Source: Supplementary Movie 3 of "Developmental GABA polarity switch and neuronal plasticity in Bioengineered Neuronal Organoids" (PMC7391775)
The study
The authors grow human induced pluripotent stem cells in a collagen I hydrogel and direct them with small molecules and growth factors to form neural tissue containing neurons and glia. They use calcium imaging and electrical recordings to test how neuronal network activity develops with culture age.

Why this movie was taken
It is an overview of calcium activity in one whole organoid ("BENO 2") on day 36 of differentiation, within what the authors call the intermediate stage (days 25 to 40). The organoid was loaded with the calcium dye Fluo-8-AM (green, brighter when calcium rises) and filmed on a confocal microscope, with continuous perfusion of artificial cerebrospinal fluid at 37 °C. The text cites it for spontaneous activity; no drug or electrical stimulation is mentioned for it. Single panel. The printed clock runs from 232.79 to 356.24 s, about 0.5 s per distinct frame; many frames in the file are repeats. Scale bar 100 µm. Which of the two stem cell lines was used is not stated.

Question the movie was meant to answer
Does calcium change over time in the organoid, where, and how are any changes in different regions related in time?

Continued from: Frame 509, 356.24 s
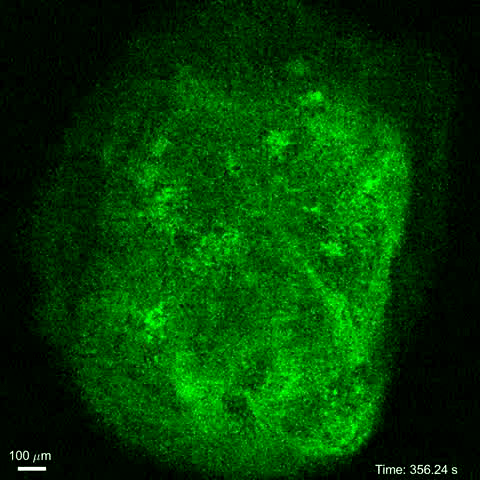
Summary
Neurons in this organoid behave as one excitable, coupled network. Firing probably starts in excitable cells, travels along axons and is amplified by recurrent synapses, perhaps including GABA that is still depolarizing at this age, as in the giant depolarizing potentials of neonatal hippocampus (PMC5572250). Fluo-8 reports the resulting calcium entry, then its clearance by pumps, exchangers and internal stores over several seconds.

The tissue was quiet from 232.79 to about 257.6 s. It then produced six spontaneous bursts, first seen at about 258.1, 264.9, 271.2, 279.9, 291.6 and 306.7 s, each recruiting most of the tissue within about 0.5 s. Intervals were about 6.8, 6.3, 8.7, 11.7 and 15 s. Unclipped cells reached about 1.6 to 1.7 times their resting signal, except in the weaker fifth burst (1.5). Calcium fell across the active regions together, half recovered in about 5 s after the first burst and 3 s after the sixth, and bursts could start before it had cleared fully. In the sixth, the corner mass ignited by 306.67 s, with the neighbouring mass just beginning, and the rest joined by 307.15 s. No further network burst followed before 356.24 s, about 49 s later, and calcium returned close to its starting level. Slow fatigue probably ended the cluster, but light damage or dye toxicity is not excluded.

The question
Calcium does change over time, repeatedly and without any stimulus mentioned. It rises in both masses near the scale bar, the oblique band and strands, the bright flank and much of the far half, and by a smaller proportion, about a third at most, along the dim margin opposite that flank. The active regions rise nearly together and recover largely together, the compact far spot more slowly. Compare 232.79 and 356.24 s (quiet) with 265.36 and 280.42 s (bursts).

The movie answers clearly whether and where, but only partly how regions are ordered in time. The corner's lead is convincing at 306.67 s and weak at 271.19 s; at 264.87 s both near masses start together, and the near-before-far order at 258.07 and 279.94 s probably reflects scan timing. Clipping hides peak sizes in the masses, and single-cell firing, cell identity, transmitter and coupling mechanism remain unresolved.

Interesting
1. The intervals lengthen while spread stays intact and the sixth burst regains its size, so fatigue may limit ignition more than conduction, perhaps through slow vesicle recovery or sodium-pump hyperpolarization, which lasts about a minute in a vertebrate spinal cord (PMC9616794). Confidence is moderate that the trend is real and low on mechanism, with one cluster recorded. Longer recordings at varied light dose, with electrodes and partial sodium-pump block, would test this.

2. The corner mass fires before the rest at 306.67 s and perhaps in the third burst. It may be a preferred initiating site with dense recurrent wiring. Confidence is moderate for the sixth burst and low for a fixed site. Faster imaging, local tetrodotoxin or silencing of the corner, and stimulation there versus elsewhere would test it.

3. The oblique band and strands reappear in the same places at 265.36 and 280.42 s, converging at the flank between the masses. They may be axon tracts carrying the burst. Confidence is moderate that they are active and low that they are required. Axon and glial staining, tract tracing, and laser cutting during imaging would test this.

